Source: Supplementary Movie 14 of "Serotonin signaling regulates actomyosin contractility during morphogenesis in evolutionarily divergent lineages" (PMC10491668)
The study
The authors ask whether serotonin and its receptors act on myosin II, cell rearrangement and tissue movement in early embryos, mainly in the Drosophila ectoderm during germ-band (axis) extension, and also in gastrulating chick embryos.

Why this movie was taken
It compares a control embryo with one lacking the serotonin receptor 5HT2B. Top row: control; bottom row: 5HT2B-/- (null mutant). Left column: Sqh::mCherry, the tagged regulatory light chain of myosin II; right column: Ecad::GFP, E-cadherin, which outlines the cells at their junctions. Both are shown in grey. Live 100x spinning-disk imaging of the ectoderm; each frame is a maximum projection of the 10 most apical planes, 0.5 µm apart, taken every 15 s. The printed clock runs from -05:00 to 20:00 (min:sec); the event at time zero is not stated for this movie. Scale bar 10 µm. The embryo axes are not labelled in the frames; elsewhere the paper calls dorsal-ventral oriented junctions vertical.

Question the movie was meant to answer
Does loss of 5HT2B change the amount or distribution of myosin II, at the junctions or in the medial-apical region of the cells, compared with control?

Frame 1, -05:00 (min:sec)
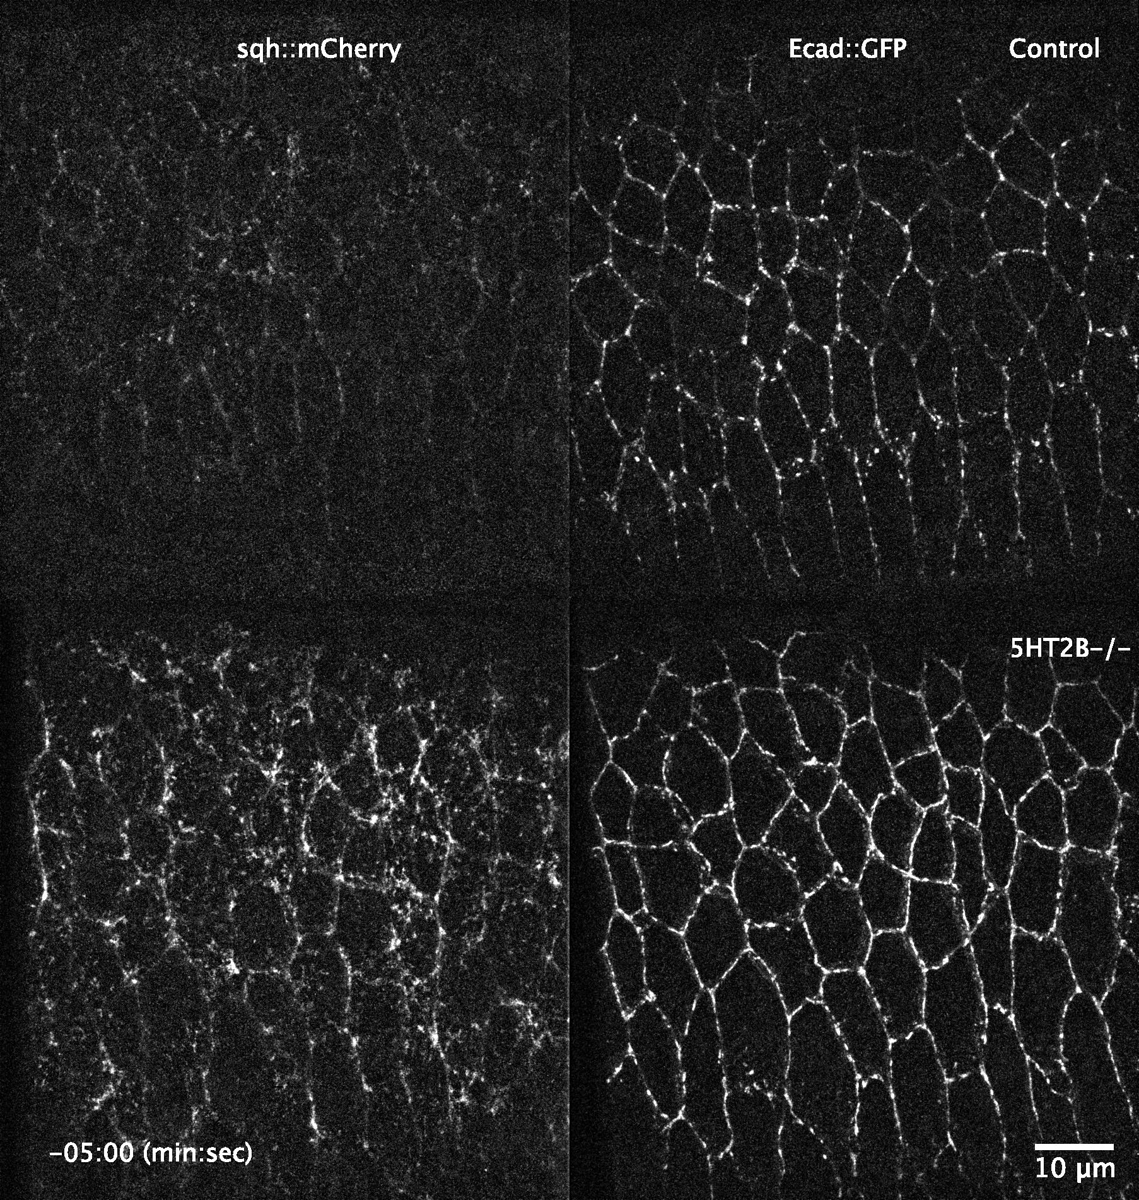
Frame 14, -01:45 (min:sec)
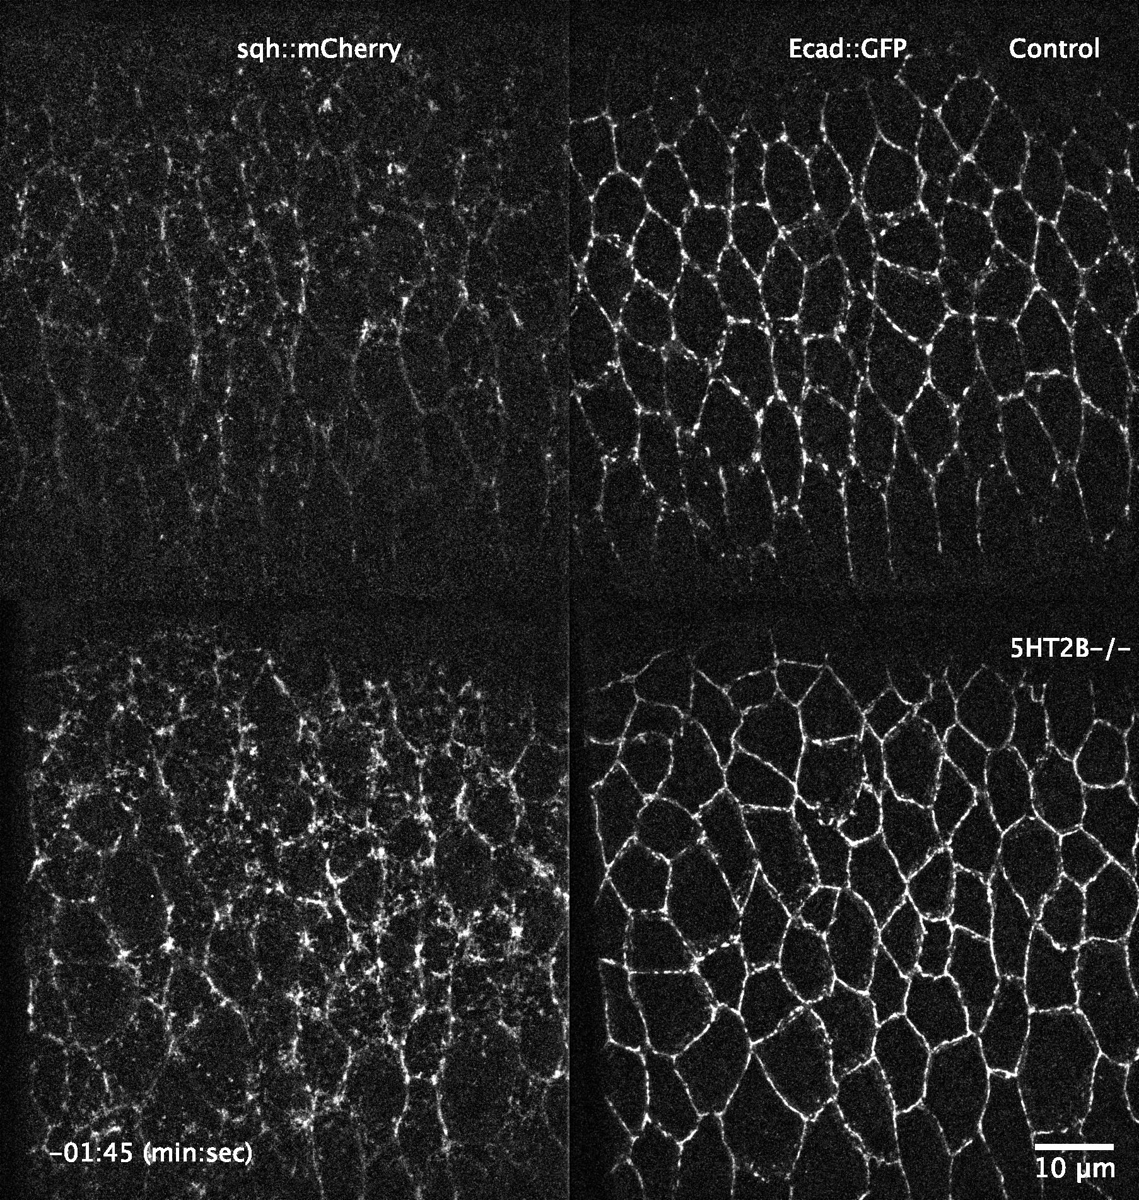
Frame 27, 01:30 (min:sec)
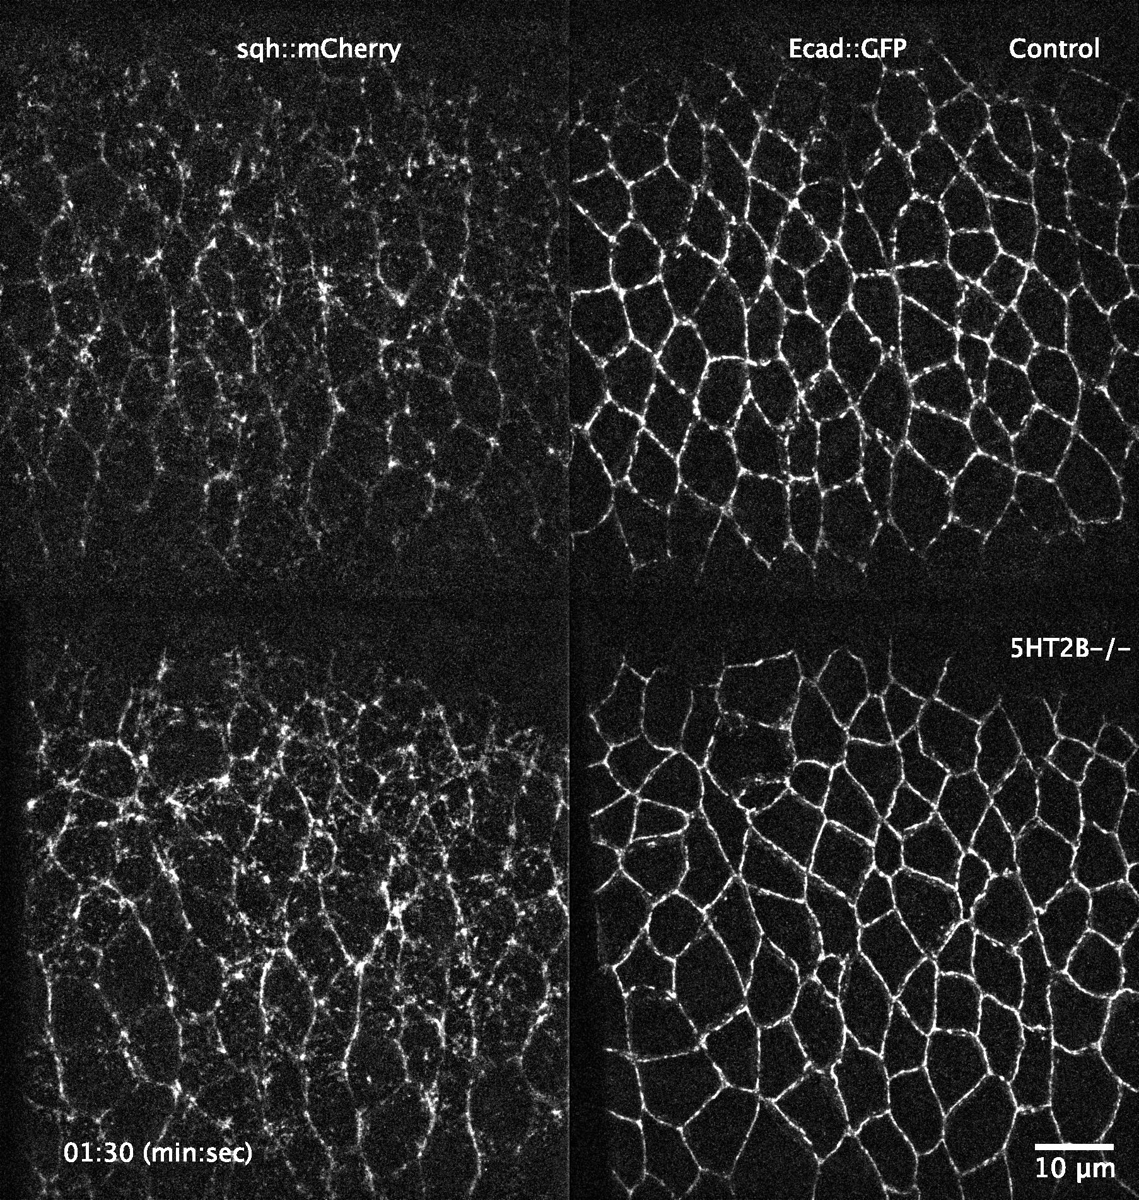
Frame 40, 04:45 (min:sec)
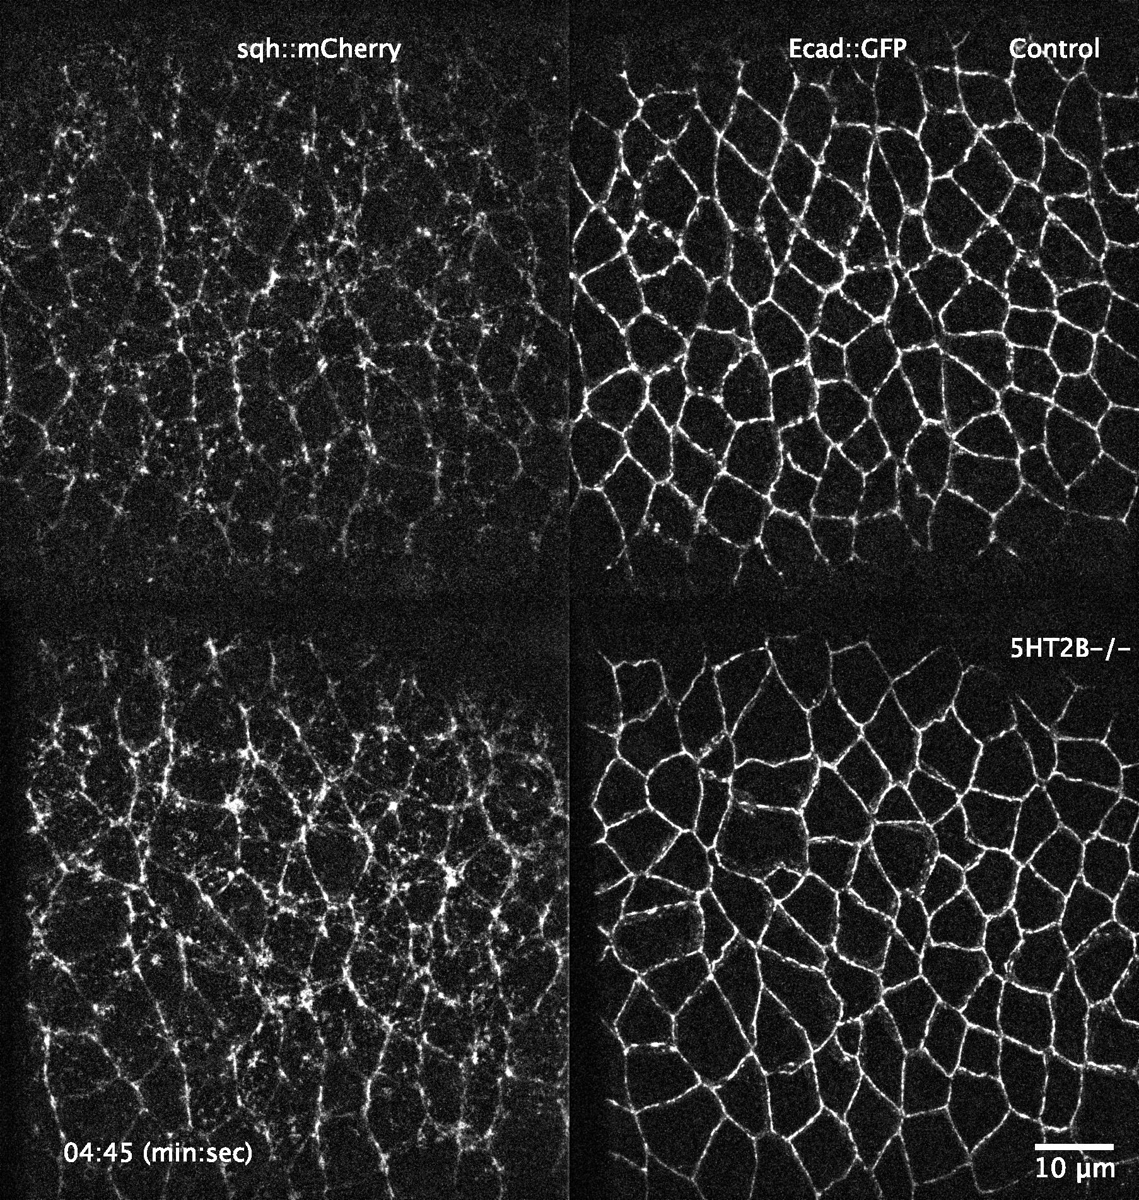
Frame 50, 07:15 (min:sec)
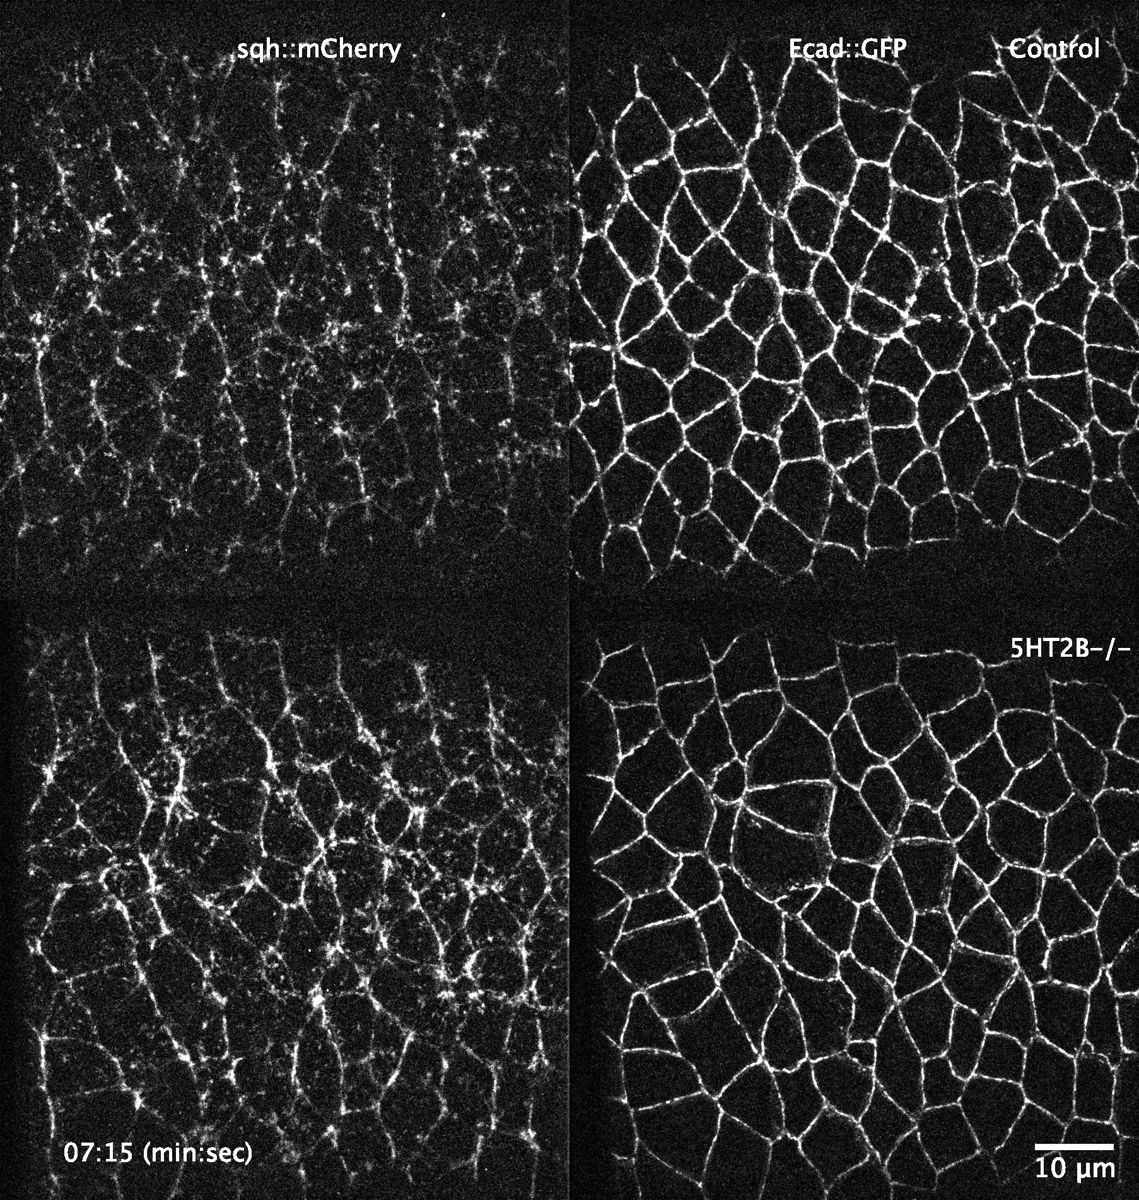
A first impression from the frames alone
Mechanical clock and cell-cycle clock may disagree: the mutant is ahead in tissue mechanics but not in mitosis. Frames: the mutant is already converging and myosin-rich at -05:00, while the control is stretched until about -01:00, so the mutant is mechanically at least four minutes ahead. Late on, large rounded Sqh-poor cells appear in both far margins at about 17:45 to 20:00. Only the control shows a shortening Sqh band (18:30 to 20:00). Known: post-blastoderm mitoses follow a stereotyped domain schedule. Inference: if matched domains are in view, the mutant is not older overall, and its myosin build-up or mesoderm pull has come early relative to the cell cycle. Otherwise the fields simply cover different domains.

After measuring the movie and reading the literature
Matched divisions probably reflect how movies were aligned
The mutant embryo starts narrowing several minutes before its paired control while both divide at about the same clock time, but the movies were probably lined up by those divisions and three of three other controls narrow just as early, so this pair does not show tissue mechanics running ahead of the cell cycle.

The decisive test cannot be run: the movie does not state what set its clock, begins after cellularisation, and has no landmarks to match mitotic domains. The cause is therefore inferred.

During fly gastrulation, mesoderm invagination stretches the ectoderm; the sheet then narrows as myosin builds up, and dorsal cells later divide. The first reader saw the 5HT2B mutant narrow before its control while both divided together, and proposed that mechanics had run ahead of the cell cycle.

The offset in this one pair is real. The control stretches until about -1.4 min, while the mutant already narrows at -1.5 %/min at the start. Myosin reaches 80% of its own maximum at -1.25 min in the mutant and +3.25 in the control. Two other measures, cell shape and anterior-posterior extension, do not show the lead. Rounded dorsal cells appear from about 16-17 min in both embryos. The mutant, too, shows late myosin streaks there.

The inference fails on two counts. First, the paper times its myosin series '30 min after the cellularization front passes the nucleus or 20 min before the cell divisions in the dorsal ectoderm'. Dorsal streaks appear by 20:00 in 8 of 12 rows. The shared division time is probably how embryos were lined up, so it cannot show that the mutant is not older. Four rows lack a clear streak, so this is not proven.

Second, this control is unusual in its stretch. All 3 other controls that start at -5:00 already narrow, at -3.3, -5.8 and -3.5 %/min, further on than the mutant; 8 of 10 embryos starting then do so.

Myosin timing is less clear, and partly against this reading. Only 1 of 3 other controls matches the mutant; two resemble its paired control. In Movie 15 the 5HT2B knock-down also reaches 80% first, at or before 0:00 against 8.25 min, so 2 of 2 pairs agree. This could be a real advance or simply a higher early level that plateaus. Fig. 5b, with higher myosin at all three times, favours level, and the null's axis extension is delayed by almost 15 min.

The nearest study, PMC11081494, synchronises several embryos on strain and then checks myosin onset and first division. Wild-type events scatter by about 2 min elsewhere. Supplementary Fig. 6, which plots this mutant, was not available. What remains is one unreplicated stretch offset and an untested hint about myosin timing.

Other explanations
1) Different mitotic domains or AP positions, about 15% as main cause. For: dividing cells upper left in control, upper right in mutant; control moves up to about 48 px/min (6 um/min) along AP, mutant at most about 14. Against: both groups lie at the margin opposite the stretched side. Untested: no landmarks.
2) 5HT2B loss really advances myosin build-up relative to division, about 10%. For: 2 of 2 5HT2B-loss embryos reach 80% of own maximum earlier than paired controls. Against: a Movie 2 control and a 5HT2A-/- Trh++ embryo (-1.75 min, very dim, so noise floor inflates it) are as early; Fig. 5b shows control and dsRNA both rising from T0 to T10 with dsRNA higher at all three times, n=5 and 12, which fits a higher level; the null's axis extension is delayed almost 15 min. A high early level that plateaus gives the same normalised curve without any change in timing.
3) Real advance of the end of stretch in 5HT2B loss, about 4%. For: this pair only. Against: 3 of 3 other -5:00 controls.
4) Strain-fit artefact, about 1%. The first fit at 30-s lag disagreed with the later one: it gave control DV strain rate near zero or positive until about +1.5 min and AP contraction at 7-13 min. It failed on fast motion and was replaced. All fits show the mutant converging before this control.

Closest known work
PMC10491668 (source, opened): supplies the division-based timing rule and the myosin increase; does not compare mechanical and mitotic intervals.
PMC11081494 (opened at passages), nearest: 4 wild-type and 6 twist movies synchronised on AP strain, then checked with myosin appearance and first divisions; lateral divisions group at about 32 min, mesectoderm divisions nearly 10 min late in twist; shows that mesoderm invagination stretches ectoderm along DV. Same comparison of clocks, different mutant, real replication.
PMC12527948 (opened at passages): wild-type mitotic domains 14.6 +/- 2.4 min and cephalic furrow 7.2 +/- 2.2 min after gastrulation (16 embryos); head domains, so only a guide to scatter.
PMC9262390 and PMC9183233: search openings only, not opened.
Left as new: only an unreplicated timing offset in one embryo pair, not a finding.

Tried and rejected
Cell-shape segmentation: noisy where early Ecad is punctate; did not resolve the offset, counted against it. PIV at 30-s lag: gave AP contraction in the fast control that the later fit does not; replaced. Movie 1: no sheet stretch or divisions resolved. Movie 15: begins at 0:00, too late for stretch end. 'Mutant has no late Sqh band' rejected. Absolute Sqh brightness not used for timing because the mutant is brighter throughout (maximum 26.0 vs 18.3). Normalised Sqh is limited by noise floor and plateau, so 80% times are a guide only.

